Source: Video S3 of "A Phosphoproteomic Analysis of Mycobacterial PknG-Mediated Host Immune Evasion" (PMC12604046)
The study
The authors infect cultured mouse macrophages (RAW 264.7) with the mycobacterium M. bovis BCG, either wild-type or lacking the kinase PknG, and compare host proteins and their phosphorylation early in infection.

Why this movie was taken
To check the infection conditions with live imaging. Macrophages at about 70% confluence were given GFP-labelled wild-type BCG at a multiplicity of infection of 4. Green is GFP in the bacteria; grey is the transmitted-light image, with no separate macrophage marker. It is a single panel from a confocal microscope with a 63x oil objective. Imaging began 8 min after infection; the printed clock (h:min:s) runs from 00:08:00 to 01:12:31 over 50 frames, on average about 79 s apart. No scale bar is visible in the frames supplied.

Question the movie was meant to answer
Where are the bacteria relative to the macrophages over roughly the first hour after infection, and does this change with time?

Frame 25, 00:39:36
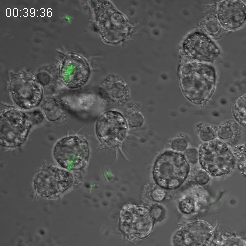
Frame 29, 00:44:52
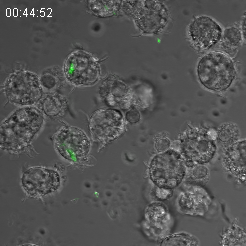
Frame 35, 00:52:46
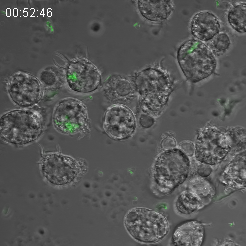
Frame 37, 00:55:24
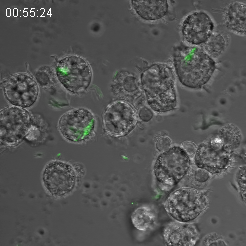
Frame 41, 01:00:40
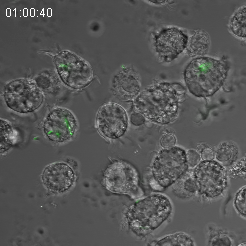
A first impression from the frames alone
A pale, probably dead cell body stably holds a thin BCG strand. Seen: a thin GFP strand appears at the rim of this pale body at frame 30 and remains at or near that rim, with changing brightness, in most displayed frames to 41, about 14 min. Weak specks are also seen at its opposite rim around frames 22-27. The notes follow only bacteria at dense macrophages. Inference: if the body is a damaged cell, lasting bacterial association needs no active phagocytosis, so persistence at a cell is weaker evidence for uptake than assumed. Such bodies could act as a sink lowering the effective multiplicity, or as bait delivering BCG to macrophages that clear debris. Joint travel with a motile cell remains stronger evidence than persistence alone.

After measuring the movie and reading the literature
Bacterium clings to a pale, inert-looking cell body
In one movie, a rod-shaped BCG bacterium (or thin cord) stayed on the edge of one pale, inactive-looking cell body for about 14 minutes and tended to shift with it; whether that body was dead was not tested.

What cannot be decided comes first. No dye marks dead cells, nothing distinguishes outside from inside bacteria, and the movie is a single plane. Whether the pale body is dead, and whether the bacterium adheres to it, are inferences.

What is seen is one strand on one pale body. It is present in 12 of 12 frames from 30 to 41, about 14 minutes. It is a thin line along the upper-left to upper rim, then a compact spot. Its distance from the body's centre stays at 17-19 pixels. The stage is still, since a dust spot moves about one pixel or less, and the strand's steps follow the body's more than chance would give (correlation 0.63, permutation p=0.01, nine steps). Small free bacteria last at most three frames under the same tracker, and a second bacterium passes in frame 38 while the strand stays.

Some measurements weaken a rigid attachment. Vertical co-motion alone is not significant. Measuring position relative to the body reduces scatter only from 6.0 to 4.3 pixels, and the angle around the body wanders between 112 and 150 degrees. The strand may slide, pivot, or sit on a turning body.

The body is faint and granular with a disc-like centre, shows no filopodia, is squeezed by neighbours, and was there in frame 1. That suggests a remnant, but a motion test of inertness was inconclusive.

The wider inference must be narrowed. This one case shows that a bacterium can stay about 14 minutes at a body with no visible sign of engulfing it, so persistence alone is weak evidence for uptake. It does not show that pale bodies are a sink: about five others in this movie held no lasting green in the sampled frames, and none of five other movies gave a clear repeat. One, Video S8, is ambiguous; contacts in Video S1 are brief.

After frame 41 a dense macrophage presses on the body. Green is seen at the border, over the macrophage and at its edge in frames 42, 44 and 45, not in 43 or after 45. Transfer is possible; loss from the plane is more likely.

The source paper uses the videos only to confirm uptake. The nearest paper opened shows Pseudomonas on apoptotic cells being pulled off by macrophages; Mtb inside dead macrophages is also known. What is left as new is one unstained candidate case with BCG.

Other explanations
1) Live, rounded or weakly adherent cell holding the bacterium at its surface, about 0.2: no dye, inertness test inconclusive; against it, no filopodia seen and passive shoving. 
2) Bacterium held by the dish or by a neighbour's fine process next to the body, about 0.17: the upper-left carrier's processes come close in frames 31 and 34, and the dish-frame scatter is only 6 px; against it, co-motion with a still stage. 
3) Different drifting bacteria, about 0.04: small free objects last at most 3 frames, and in frame 38 a second bacterium passes while the strand stays. 
4) Bacterium inside the body, about 0.03: it lies on the outer edge and first appears in frame 30. 
5) Display artefact, about 0.01: the signal moves and turns. 
End of the episode (frames 42-46): lost out of plane or drifted 0.5, transferred to the macrophage 0.3, unrelated bacterium 0.2.

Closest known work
Nearest: PMC13645013 (opened, passages): P. aeruginosa attaches stably to apoptotic cells, and macrophages, including RAW 264.7, pull bacteria off them with actin protrusions. Same: bacterium on a dead-cell surface, contact by a RAW macrophage. Differs: Pseudomonas, deliberately prepared and identified apoptotic cells, uptake demonstrated. 
PMC5158079 (opened, passages): P. aeruginosa binds apoptotic and necrotic epithelial cells and is taken up by efferocytosis; the authors contrast this attachment with mycobacteria inside dying cells. 
PMC5319838 (opened, passages): Mtb inside macrophages it killed grows there, and the dead cells are taken up by others; differs in being internal and over hours to days. 
PMC9045221 (not opened, abstract start): M. avium and M. intracellulare attach to erythrocytes. PMC7841155 (not opened). 
Left as new: only the candidate case of BCG on the outside of a pale remnant that predates the strand's arrival, within about an hour. Not found in the searches made, which cover open papers by title and abstract only.

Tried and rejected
Fixed-template tracking of the body failed (0.15-0.45); replaced by consecutive registration and hand-read centres. Template drift check on dust failed (0.3-0.4); replaced by a dust-spot centroid, which shows drift of about 1 px or less. Motion as a test of death: inconclusive. Sink idea: not supported by the about 5 pale bodies sampled in the right-hand cluster or the crops in checks. Track lengths in the other movies mostly follow bacteria in or on live cells and were not used.

